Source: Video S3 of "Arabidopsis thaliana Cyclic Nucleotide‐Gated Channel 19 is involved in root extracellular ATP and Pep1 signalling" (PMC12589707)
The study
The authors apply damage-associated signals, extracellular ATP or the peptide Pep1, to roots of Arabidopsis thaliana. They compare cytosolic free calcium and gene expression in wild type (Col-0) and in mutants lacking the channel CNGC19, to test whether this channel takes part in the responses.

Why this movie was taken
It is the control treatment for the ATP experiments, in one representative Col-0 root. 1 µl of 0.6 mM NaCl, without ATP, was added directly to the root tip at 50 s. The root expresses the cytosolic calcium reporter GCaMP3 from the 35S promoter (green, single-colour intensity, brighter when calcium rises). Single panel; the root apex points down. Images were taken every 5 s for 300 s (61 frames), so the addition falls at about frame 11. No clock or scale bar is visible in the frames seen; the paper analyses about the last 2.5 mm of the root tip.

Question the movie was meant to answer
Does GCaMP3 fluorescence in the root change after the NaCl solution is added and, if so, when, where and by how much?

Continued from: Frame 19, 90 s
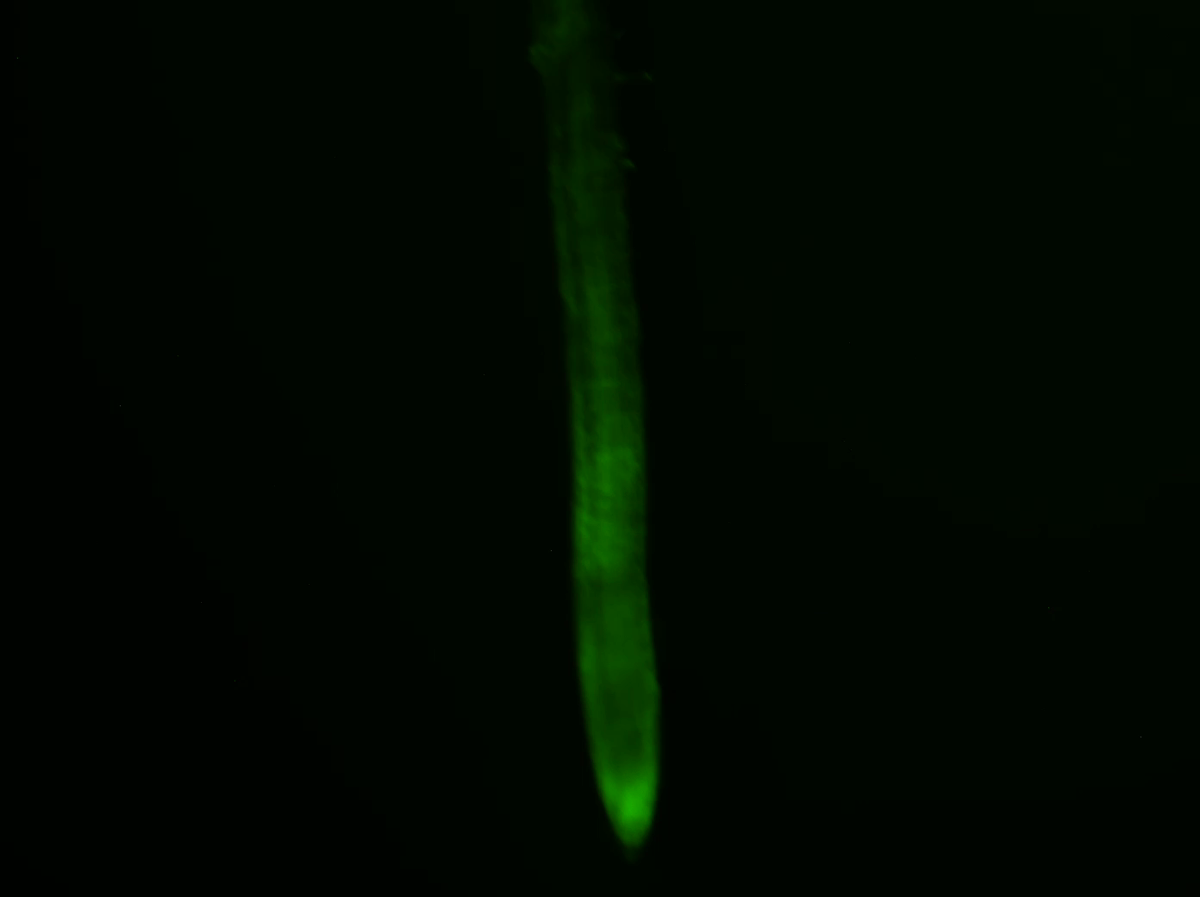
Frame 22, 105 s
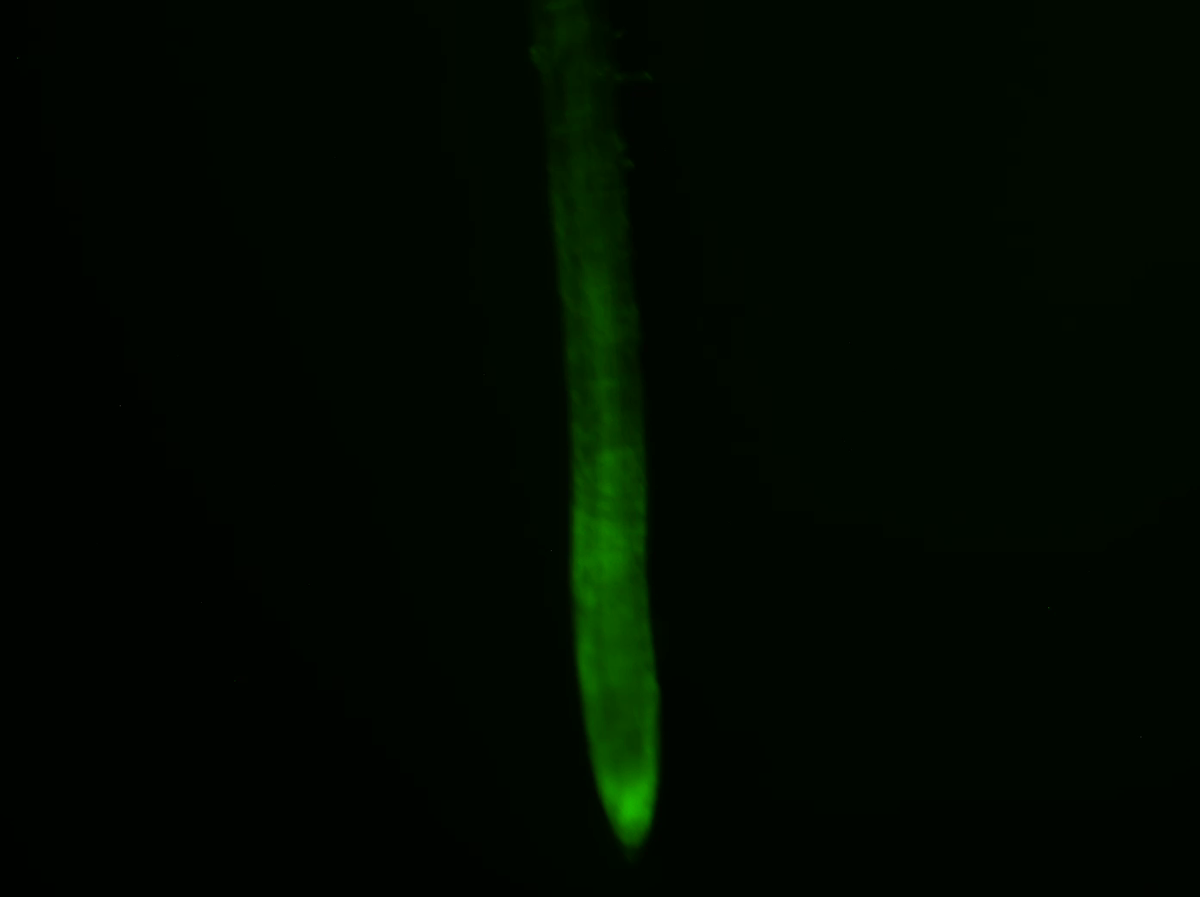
The calcium response is crossing the edge where it seemed to stall, so that edge is not a barrier and the cells there can respond. GCaMP3 rises in the formerly dim strip just tipward of the band, clearest by 105 s as streaks along one flank that soften the edge. The band's peak has moved about one root diameter in 15 s, close to its earlier pace, so there is no sign yet that the relay is weakening.

Just shootward of the band, cells on both flanks lose signal while a square-ended central patch persists. The patch's fixed end suggests cell borders, so neighbouring cells or files probably clear calcium at different rates, although deeper tissue contributing to the signal could look similar.

The older root, which had been recovering, begins a second, weaker rise. From a low point at 90-95 s its signal climbs by about a tenth while the cells between it and the band are still dimming. Calcium entry has therefore probably resumed there, rather than the first rise simply decaying. The nearly still outline favours calcium changes over optics. The cap creeps upward a little without a front entering it.

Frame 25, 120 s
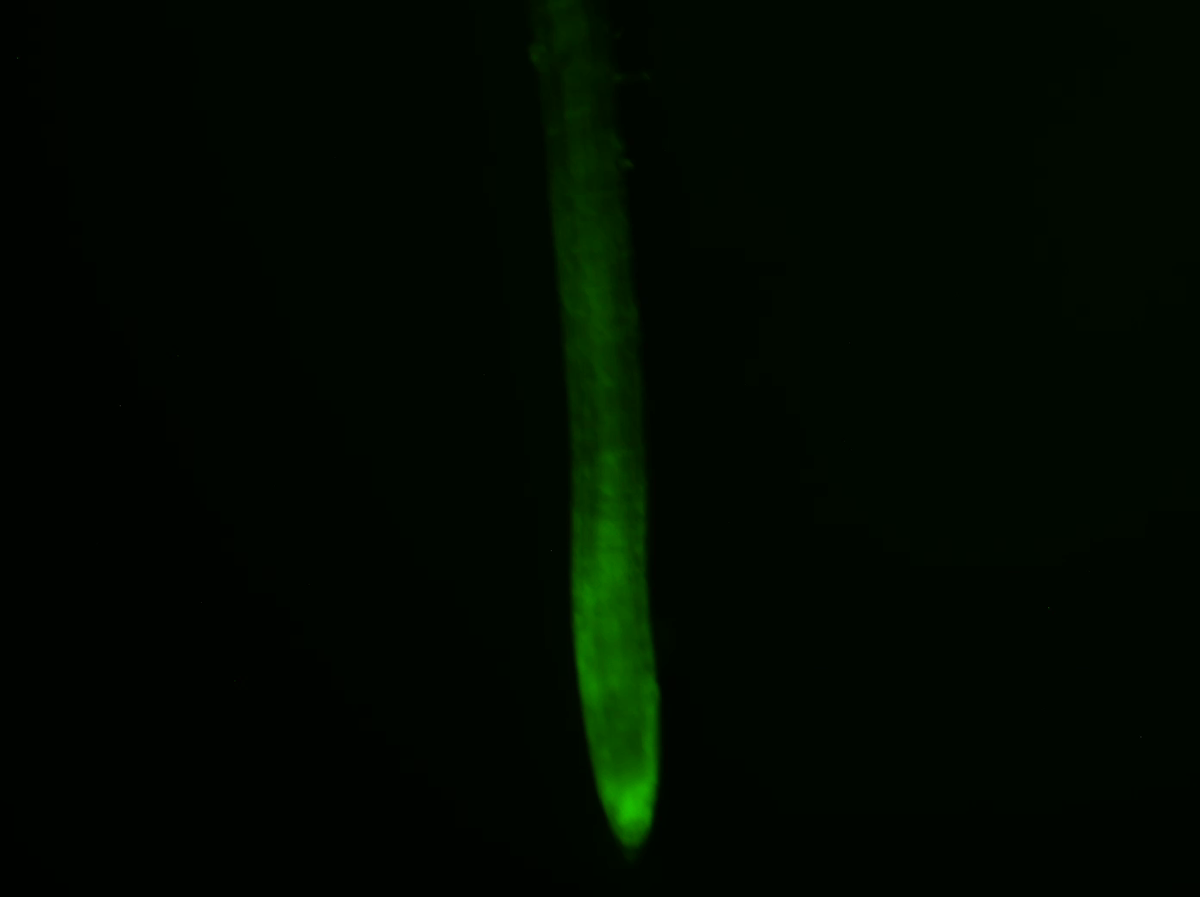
The calcium response is now entering the meristem. GCaMP3 rises in the small cells tipward of the old band, first in patches along one flank and then across much of the root, while the band's peak moves tipward by nearly one root diameter in 15 s. The front now lies about two diameters from the apex, near a shoulder that is probably the shootward edge of the lateral root cap. The core just beyond remains comparatively dim. The cap brightens slightly, by about 5% in 15 s, which could be a small rise of its own or light scattered from the meristem.

Behind the front, flanking cells keep losing signal as calcium is probably cleared, and the square-ended patch fades and narrows to a central strip. This strip could be a slowly recovering cell file or deeper tissue, perhaps the stele, showing through as surface cells dim.

The second rise in the older root is now plain: much of it is about a fifth to a third brighter than at its 90-95 s low point, across its width but strongest centrally. The root thus carries two active regions at once, one advancing into the meristem and one back in older tissue, with recovering cells between them. The still outline continues to favour calcium changes over refocusing.

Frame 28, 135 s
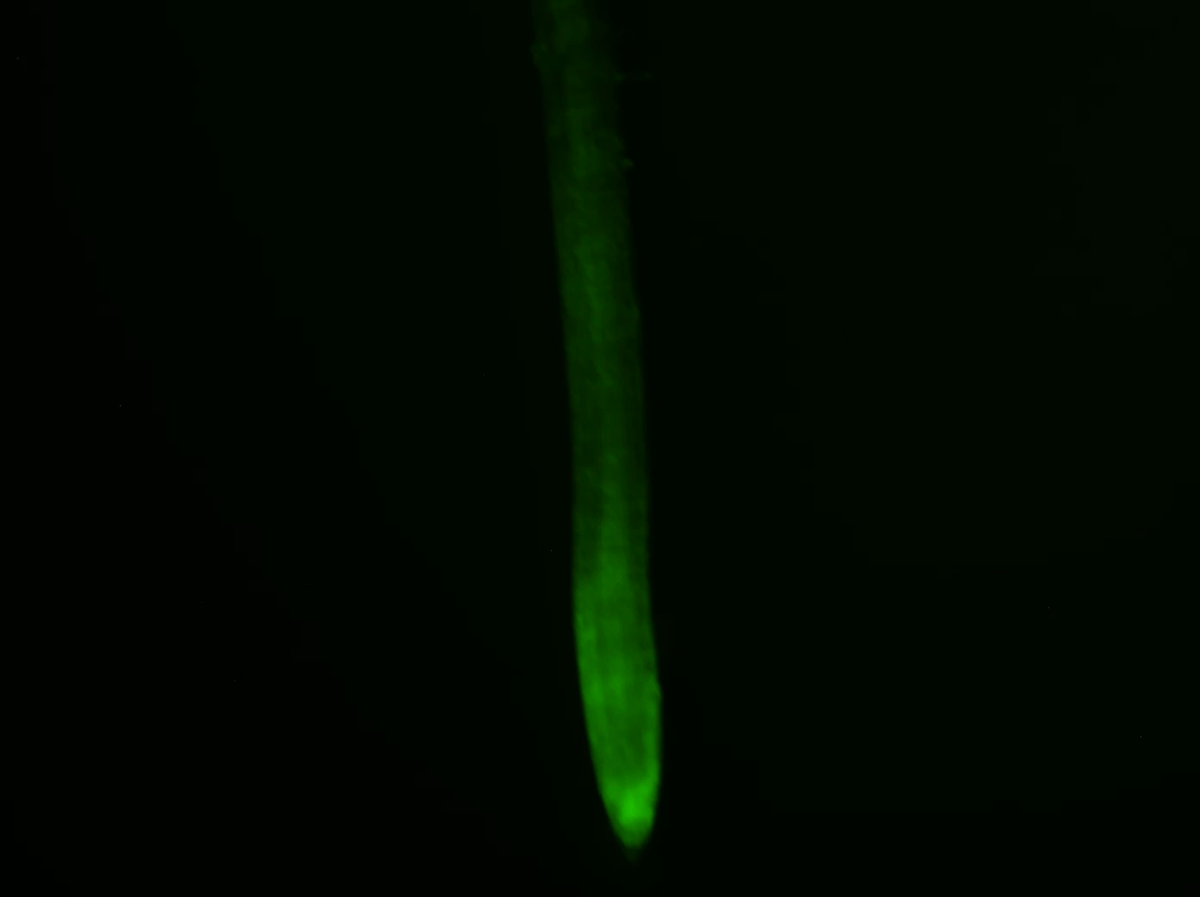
The calcium response is pushing into the last dim part of the meristem, beneath the lateral root cap, while cells behind it recover. GCaMP3 first strengthens just shootward of the cap shoulder, and the dim core beyond, which had been creeping up, now brightens by about a quarter in 15 s, so these small dividing cells also appear able to respond. The front is diffuse, and the bright cap shows no clear further gain of its own.

The trailing edge moves tipward by about three-quarters of a root diameter in 15 s, at least keeping pace with the front, as cells on both flanks lose signal and probably clear their calcium. The square-ended patch has largely gone, leaving a tapering central strip. Because this strip also fades, it is not just a fixed bright background; inner tissue may be recovering later than the epidermis, although these frames cannot resolve depth.

In the older root the second rise is passing its peak in the cells nearer the elongation zone, while the oldest cells in view still brighten slightly. Its crest therefore lies farther shootward than before, opposite to the first response. This could mean a signal spreading back toward the shoot or simply slower kinetics in older cells.

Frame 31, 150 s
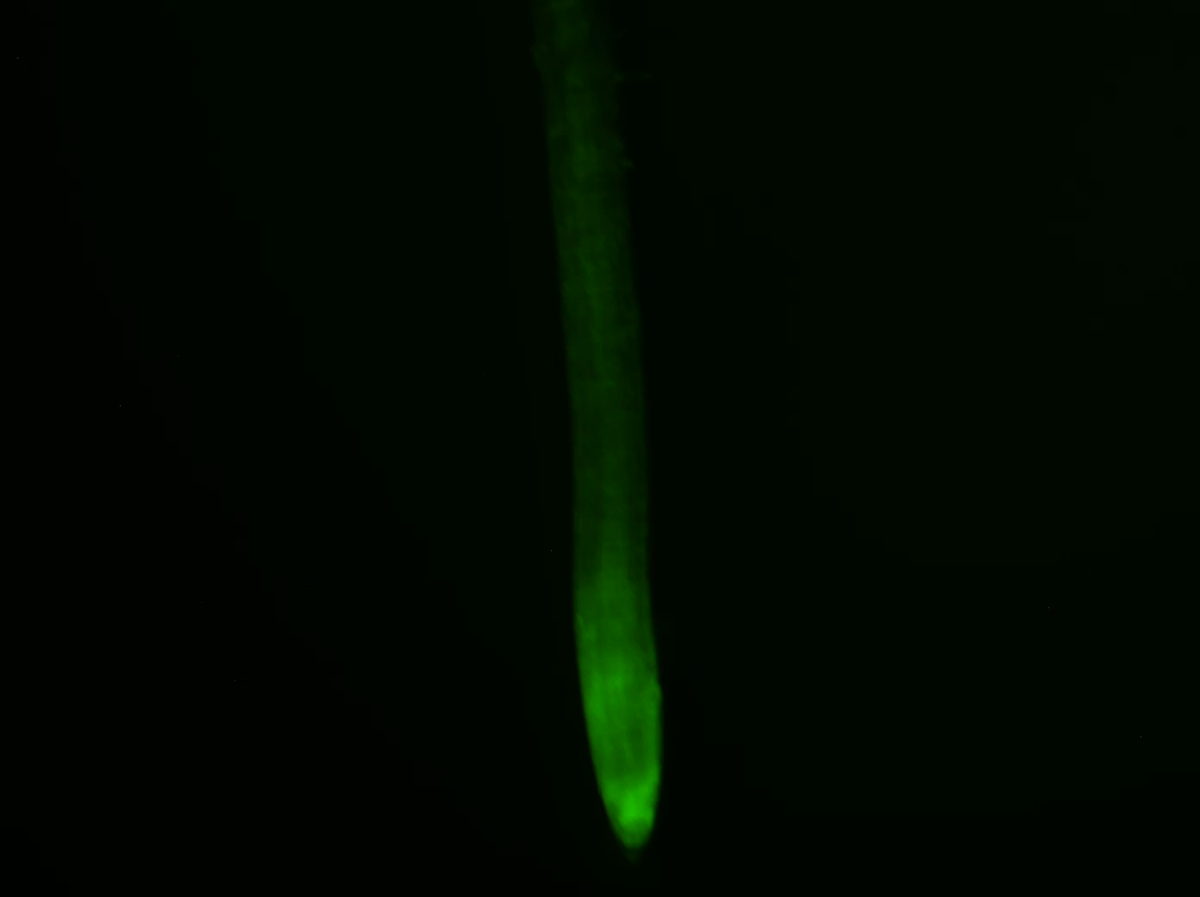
The calcium response is now strongest inside the meristem, where entry still exceeds removal, while the cells just shootward continue to recover. GCaMP3 builds near the shoulder of the lateral root cap, especially in the central files and one flank, and the gain spreads a little into the core beyond. The peak strengthens more than it travels, and a dimmer zone still separates it from the cap, which shows no clear rise. The relay may be slower among these small cells, or cap tissue lying over the core may hide part of its advance.

Behind the peak, the flanks fade and the tapering central strip shortens by roughly half a root diameter or more, so the inner tissue or late cell files that lagged are probably now clearing their calcium too. On one flank the signal drops at nearly the same level as at 135 s, so that step may partly reflect the meristem's naturally higher reporter signal rather than a moving trailing edge.

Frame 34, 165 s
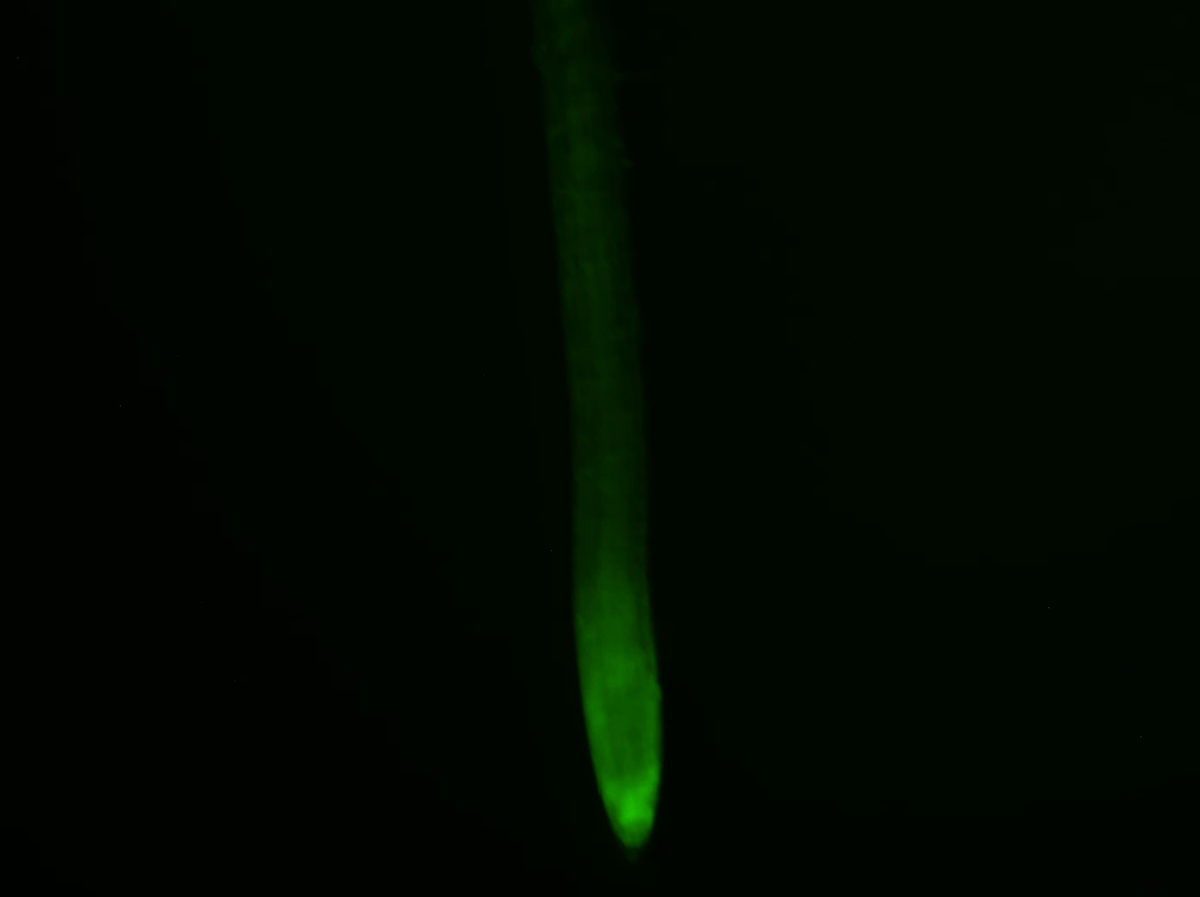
The meristem has passed its calcium peak and is starting to recover, so removal by pumps and exchangers now probably exceeds entry even at the response's most tipward site. GCaMP3 fades step by step near the lateral root cap shoulder, in both the central files and the flank that brightened by 150 s. The remaining glow is more even. The cap stays about as bright, so bleaching or weaker excitation is unlikely to explain a loss confined to tissue behind it.

No new front appears beyond the meristem core, which shows no clear further gain. The response therefore seems to be ending in place rather than advancing into the cap, although a small rise there could be hidden by its bright baseline.

Shootward, the central strip keeps dimming, in line with late clearance from inner or slower cells. The older root's second rise is also subsiding, more completely near the elongation zone than in the oldest cells, so its recovery too runs shootward. The flank step again hardly moves while the signal on its tipward side falls, strengthening the view that it partly marks the meristem's higher resting reporter signal.

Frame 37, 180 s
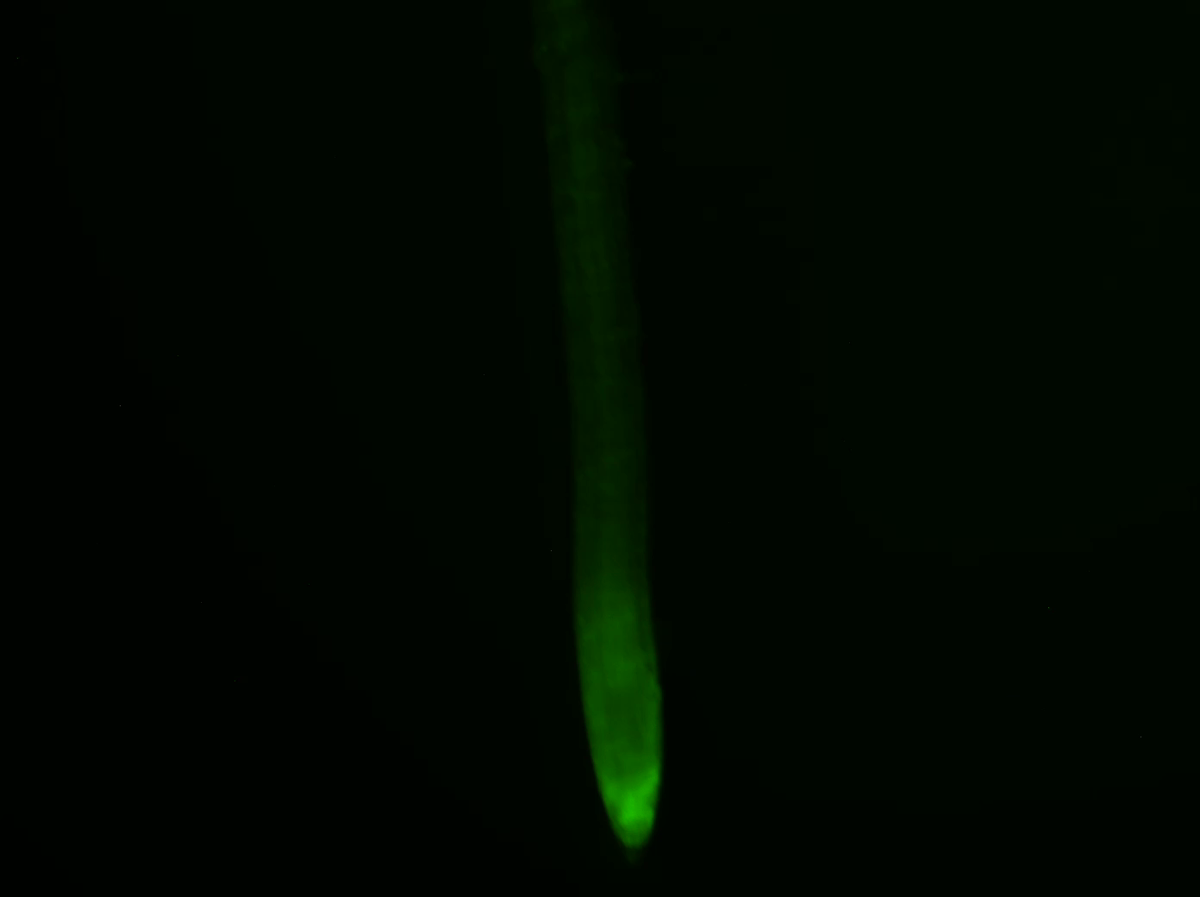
The meristem keeps recovering, with calcium removal now outpacing entry in the core beneath the lateral root cap as well. GCaMP3 fades gradually through 180 s near the cap shoulder and along the flanks, and the core dims with them. This fall supports the earlier inference that the core's brightening was a real, late calcium rise, although less light from the bright cells around it could also contribute.

The decline takes tens of seconds, whereas GCaMP3 generally releases calcium within about a second. Its pace therefore probably reflects the balance between residual entry and clearance by pumps and exchangers, rather than a slow reporter.

The cap stands out more sharply as the meristem fades, with no sign of a delayed wave entering it; only its shootward margin dims in step with the meristem. The older root is still finishing its second rise: the oldest cells remain about a third to a half above their pre-drop level, while those nearer the elongation zone are almost back. No third rise begins. The bright cap, moderate meristem and faint older root are returning, but neither meristem nor oldest tissue had settled before this frame.

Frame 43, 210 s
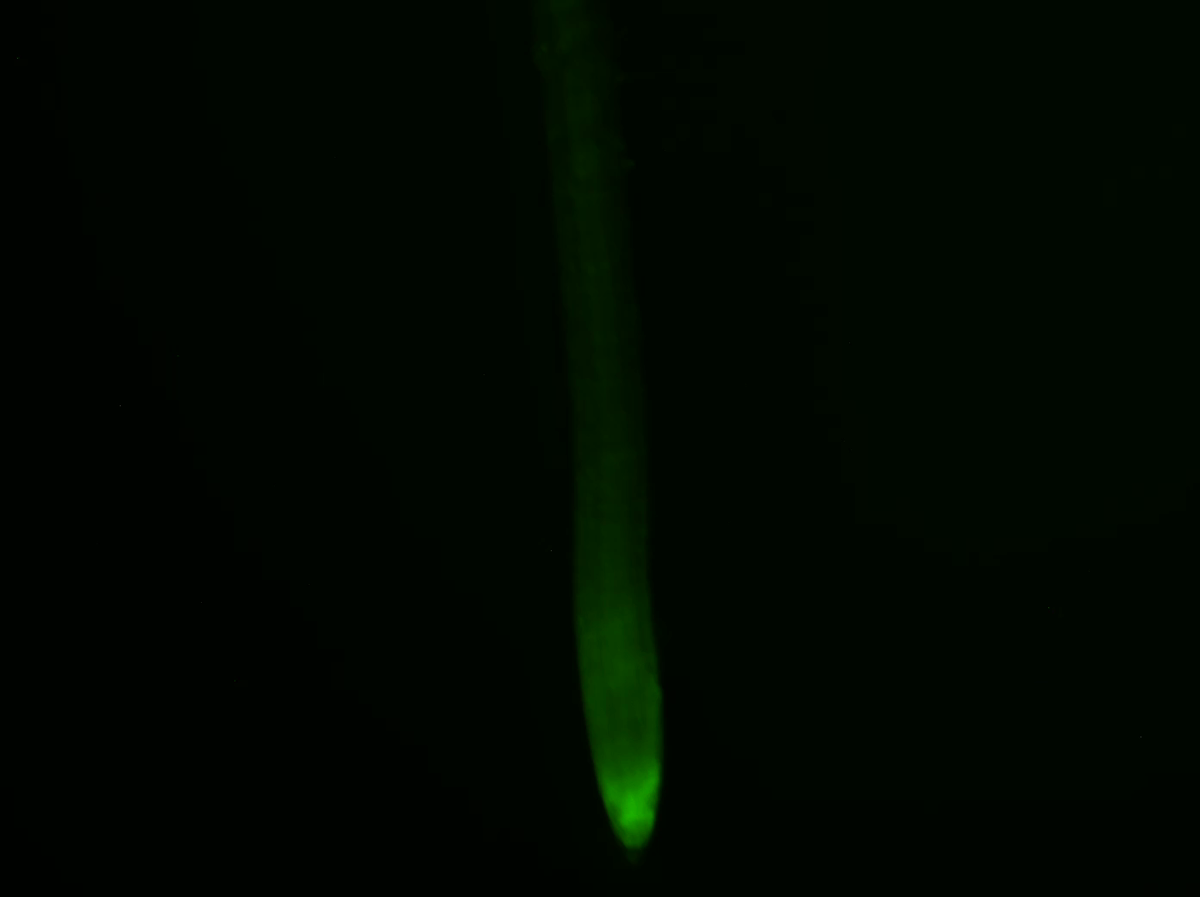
The meristem is completing its recovery, and its calcium balance appears to be approaching a steady level. GCaMP3 keeps fading near the cap shoulder, along the flanks and in the core, but most of the loss comes by about 195-200 s and later steps are small. A slowing decline is what pumps and exchangers would produce as cytosolic calcium nears rest and the excess left to remove shrinks. It is not certain that every cell is back at its own baseline.

The files fade together without a moving edge, so this is local clearance rather than further travel of the signal. The oldest tissue also dims as the tail of its second rise clears. The cap slips by about 5%, far less than the meristem's fall of a fifth, so a uniform loss of reporter signal cannot explain the meristem. The cap's loss is greatest next to the meristem, which fits a small rise of its own now clearing, or less scattered light.

No further rise appears. The drop therefore seems to have evoked a response with two phases in the older root and one travelling rise toward the tip, with no sign so far of sustained entry.

